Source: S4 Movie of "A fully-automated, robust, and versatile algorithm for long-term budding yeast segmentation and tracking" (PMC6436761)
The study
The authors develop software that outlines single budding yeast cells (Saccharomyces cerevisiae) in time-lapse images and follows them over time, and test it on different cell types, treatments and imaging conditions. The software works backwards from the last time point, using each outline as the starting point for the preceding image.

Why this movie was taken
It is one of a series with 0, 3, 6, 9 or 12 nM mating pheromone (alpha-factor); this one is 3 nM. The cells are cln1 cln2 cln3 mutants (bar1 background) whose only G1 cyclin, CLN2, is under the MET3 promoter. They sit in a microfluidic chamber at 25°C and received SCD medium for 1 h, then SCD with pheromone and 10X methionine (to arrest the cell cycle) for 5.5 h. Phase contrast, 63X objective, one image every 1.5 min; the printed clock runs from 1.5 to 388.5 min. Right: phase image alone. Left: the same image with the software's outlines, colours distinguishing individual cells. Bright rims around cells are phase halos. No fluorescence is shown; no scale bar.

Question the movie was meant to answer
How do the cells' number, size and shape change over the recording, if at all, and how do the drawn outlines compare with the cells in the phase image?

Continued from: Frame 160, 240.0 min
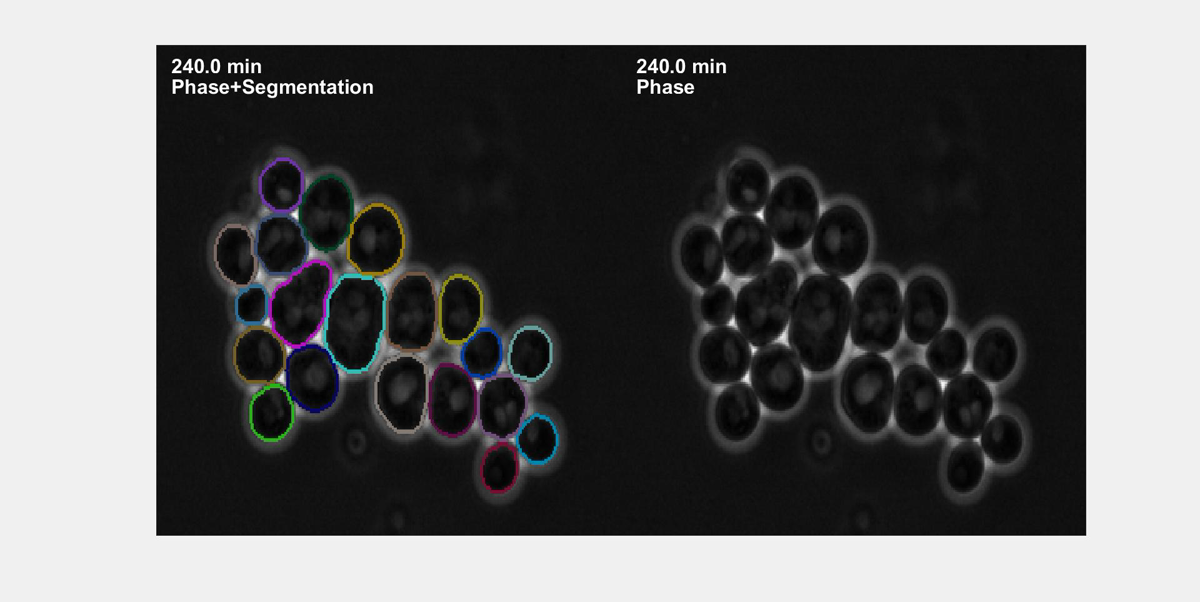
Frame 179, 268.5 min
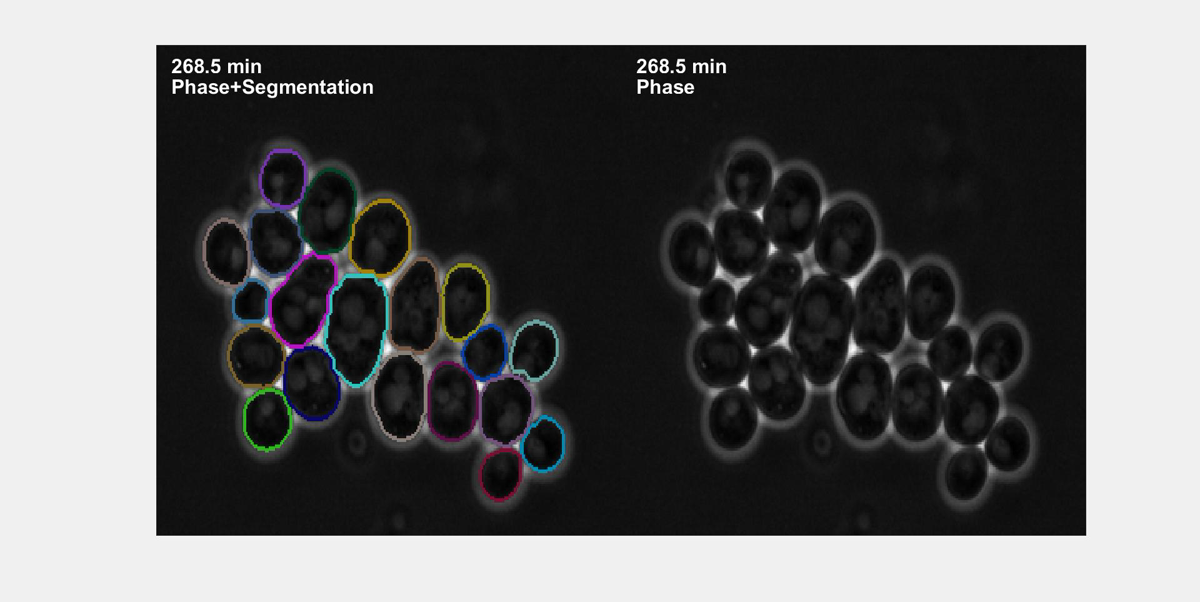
Growth is now becoming one-ended in another cell, while the arrest holds nearly three and a half hours after the scheduled switch and no cell buds. The cell flanking the largest one, opposite the lobed cell, stays blunt until about 254 min. Its upper end then draws into a taper between its neighbours, and the cell lengthens by roughly a fifth over the interval while hardly widening. Pheromone may be focusing secretion there, although this tip too grows into a gap.

The largest cell is better evidence against confinement alone: it lengthens by about 14% and tapers at its free lower end, while its upper end stays put. The lobed cell advances more slowly than before, perhaps because its gap is filling. These broad ends suggest weak polarization, not narrow mating projections; in other bar1 cells, α-factor in the low nanomolar range also often produces broad projections [PMC2586657].

Most others enlarge as rounded cells and spread apart, the smallest upper-cluster cell at the same relative pace.

All twenty outlines persist and trace the new taper. A small spike on one lower-group outline at 268.5 min is probably a contour error.

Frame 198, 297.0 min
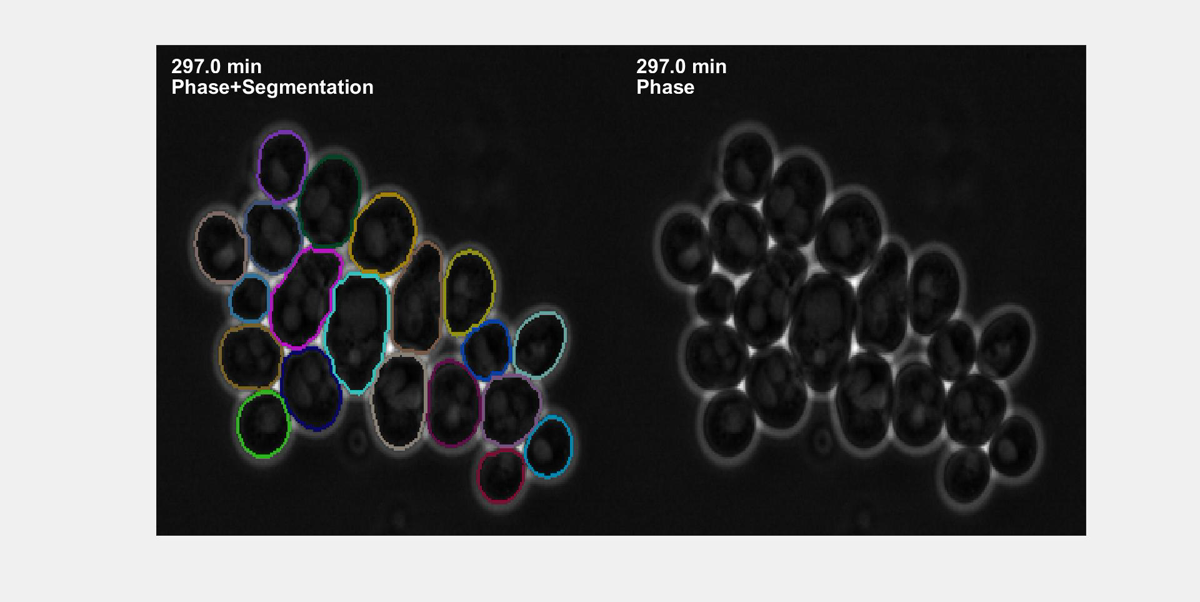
Growth is becoming one-ended in more cells while the arrest holds nearly four hours after the scheduled switch: no cell buds. The cell flanking the largest one keeps extending its upper end, steadily, by about a fifth of its length, while its lower end hardly moves and its width does not change. The tip narrows beside its neighbour and now reaches the colony edge, making the cell pear-shaped and a stronger candidate for pheromone-guided secretion.

The topmost small cell and the outermost small cell of the lower group, nearly round before, also lengthen into ovals toward open medium, by about a quarter and a fifth, where squeezing cannot easily explain the direction. Their ends remain broad, so 3 nM may only weakly concentrate Cdc42 and wall growth, but some elongation could be ordinary G1 growth.

The lobed cell lengthens by about a tenth while its end broadens by about as much, and the largest cell extends slightly less at its lower end. The smallest upper-cluster cell stays round but gains about a quarter in area, as much as any cell.

All twenty outlines persist and follow the narrowing tip; the lower-group spike is gone by 273 min, confirming a contour error.

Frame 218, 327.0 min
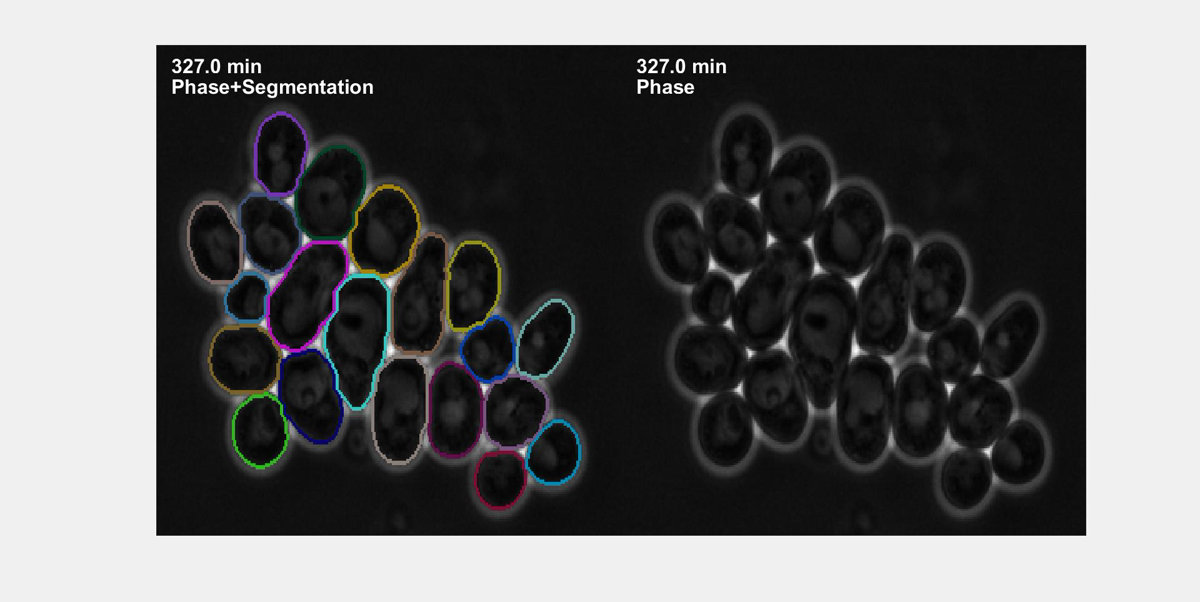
Pheromone-like directional growth is strengthening and spreading while the arrest holds nearly four and a half hours after the scheduled switch: no cell buds. The largest cell again extends its lower end, steadily, by roughly an eighth of its length while its upper end stays put, and that end narrows to a blunt point. The flanking cell lengthens by a similar fraction, and its upper tip now sits on a slight neck. Such narrowing suggests secretion and wall growth are confined to a smaller tip zone, probably through Cdc42, making both better candidate projections.

Other cells lengthen as much or more, but with broad ends. The cell beneath the lobed one and the large elongated cell of the lower group extend their free lower ends by about 15%, and the topmost and outermost lower-group small cells stretch by about a fifth into open medium, which squeezing explains poorly. The lobed cell lengthens by about a tenth while its end keeps widening, so its polarity seems to be spreading, not sharpening. The smallest upper-cluster cell enlarges as a round cell.

In the largest cell, several pale bodies give way to one large one, probably by vacuole fusion, though a focus shift could contribute.

All twenty outlines persist and follow the new tips, apart from brief nicks beside the flanking cell.

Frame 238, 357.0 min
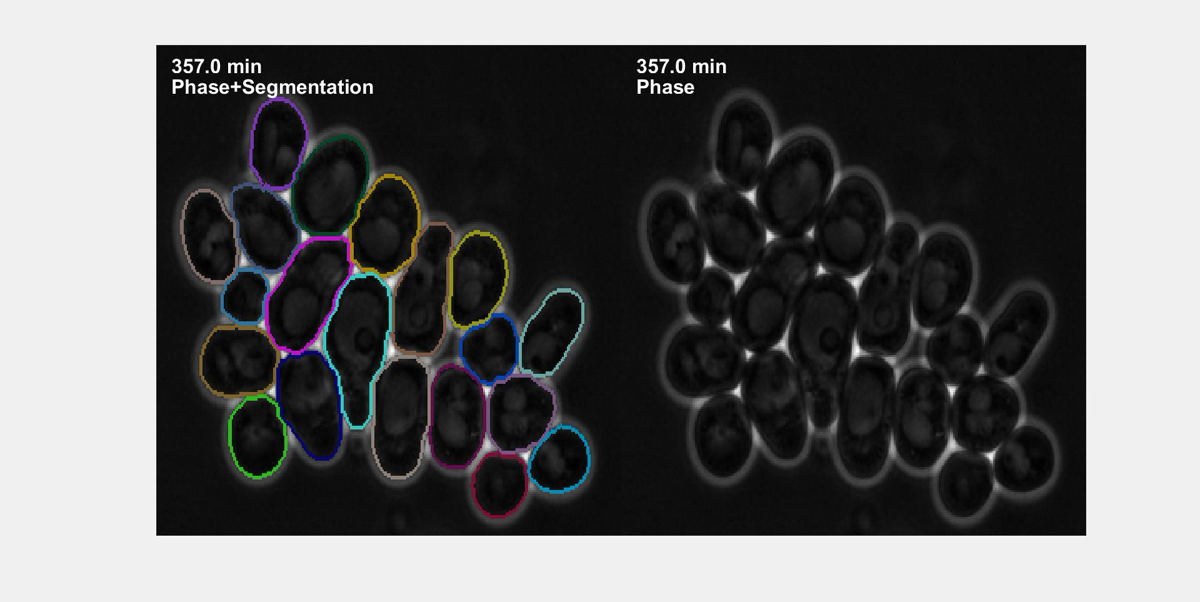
Two cells are now building what look like true mating projections, while the arrest holds almost five hours after the scheduled switch and no cell buds. The largest cell extends its lower end steadily, gaining about 15% in length, and the former blunt point becomes a narrow, nearly parallel-sided finger, less than half as wide as the cell. The flanking cell's upper tip likewise lengthens beyond its neck. Neither has the tightly pinched base expected of a bud, so focused secretion and wall growth at a maintained Cdc42 site is the more likely cause. The largest cell's pale body, probably its vacuole, stays in the wide part, while darker, granular cytoplasm fills the finger.

The cell beneath the lobed one also lengthens by nearly a fifth and tapers at its free lower end, and the large elongated cell of the lower group, below the flanking one, extends downward with a broader end. Two cells at the upper colony edge become longer ovals. The smallest upper-cluster cell stays round while gaining about a fifth in area, so it is growing but not polarizing. The response to 3 nM is thus uneven, perhaps reflecting differences in signalling or cell size.

All twenty outlines persist and follow both fingers; the lobed cell's outline gains a sharp upper corner from 342 min that phase supports poorly.

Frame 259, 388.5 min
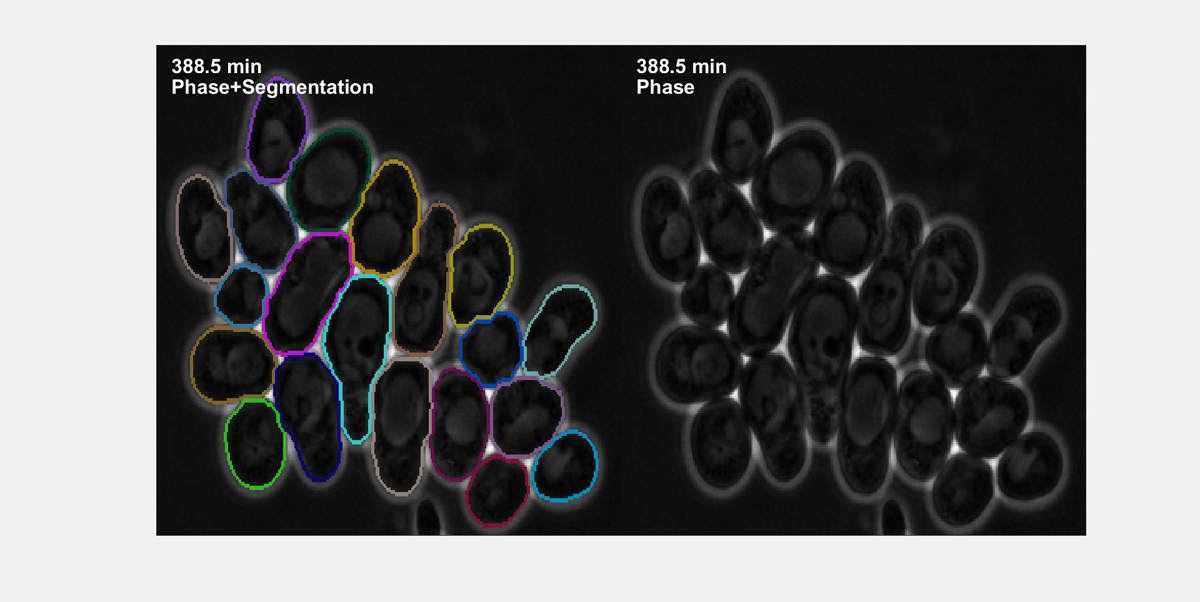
The cells are still arrested at the end of the recording, almost five and a half hours after the scheduled switch, and their growth is polarized unevenly and slowly, probably by the 3 nM pheromone. The largest cell's finger lengthens at constant width but adds under 10% to the cell. The flanking cell gains about 15% at its upper end, where a rounded tip now sits on a neck still about 60% as wide as the cell body. That broad link favours a projection, though phase contrast cannot exclude a late bud.

More cells now point outward. The cell beneath the lobed one gains nearly a fifth in length and the large elongated lower cell about a tenth, both at free lower ends that stay broad, and the outermost lower-group cell gains a waist. At the upper edge, an oval cell between the topmost cell and the smallest one lengthens by about a sixth and draws its outer end into a shoulder, and the oval cell above the flanking one tapers outward similarly. Polarity sites are probably less focused in these cells. The smallest cell stays round but again gains about a fifth in area.

All twenty outlines persist and follow the growing tips, but the lobed cell's corner still exceeds its phase image. A dark, narrow body entering at the field edge from about 373 min, probably an outside cell, has no outline.

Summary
Without the other G1 cyclins, these yeast depend on MET3-driven CLN2 to pass Start. While it is expressed, they bud repeatedly: buds swell, their mothers hardly change, and unbudded cells grow all over. Methionine and pheromone were due at 60 min, but buds still begin at about 74–80, 110 and 118 min, probably from cells that passed Start before Cln2 ran out. No bud is recognized after that, so the cells are apparently held in G1. Biosynthesis continues: the largest cell is growing again by 115.5 min, nearly all cells by 163.5 min, and the twenty outlines together cover about four times more area at 388.5 min than at 141 min.

Pheromone can focus Cdc42-guided secretion, and growth gradually becomes one-ended: in the largest and lobed cells from about 200 min, in the flanking cell from about 254 min, then more widely. By 357 min the largest and flanking cells carry narrow tips, which keep extending to 388.5 min. Others end as broad ovals, tapers or a waisted form, so polarization is slow and uneven.

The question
The movie clearly answers what changes. Outlined cells rise from nine (1.5 min) to eighteen (by 91.5 min) and twenty (120 min), then stay at twenty. Sizes increase throughout, and shapes lengthen, with narrow tips in two cells (357–388.5 min). Outlines fit large cells closely and follow these tips. They fail mainly on newborn buds, which are missed or drawn as spikes (1.5, 115.5 min), and sometimes add corners (lobed cell, 388.5 min).

The cause is partly answered by the series' movie without pheromone. There budding also pauses, but the established cells mostly stay nearly round (median length-to-width ratio about 1.2 at 297 min, against 1.4 here), and buds return from about 234 min. That supports pheromone in both the elongation and the lasting arrest. However, one cell there also becomes pear-shaped, buds also return in the 6 and 12 nM movies, and each dose is one small colony.

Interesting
1. Cells under the same nominal dose form fingers, broad tapers or ovals. In bar1 cells of other studies, 5–40 nM often gives broad projections, near a receptor Kd of about 5 nM [PMC2586657], so 3 nM may be marginal and small differences in signalling, size or space may decide how tightly polarity focuses. The variation is clear; the cause is uncertain. Image Cdc42-GTP and a pheromone-responsive reporter in isolated cells of different sizes.

2. Relative growth in the arrest falls with cell size. From 192 to 388.5 min the largest cell, with the clearest finger, doubles in area, whereas the small round cell born at about 118 min, wedged in the upper cluster, quadruples. Either size or tightly focused growth could slow the largest cell; elsewhere, shmooing cells' growth rate fell to about half [PMC5546706]. I am confident of the trend in projected area, not of the cause. Measure volume and protein synthesis in large and small cells with and without pheromone.

3. Pale bodies, probably vacuoles, go from several to one large one in some arrested cells, including the largest by 327 min. This suggests fusion during long arrest, with moderate confidence because focus could contribute. Stain with FM4-64 and compare methionine alone with methionine plus pheromone.

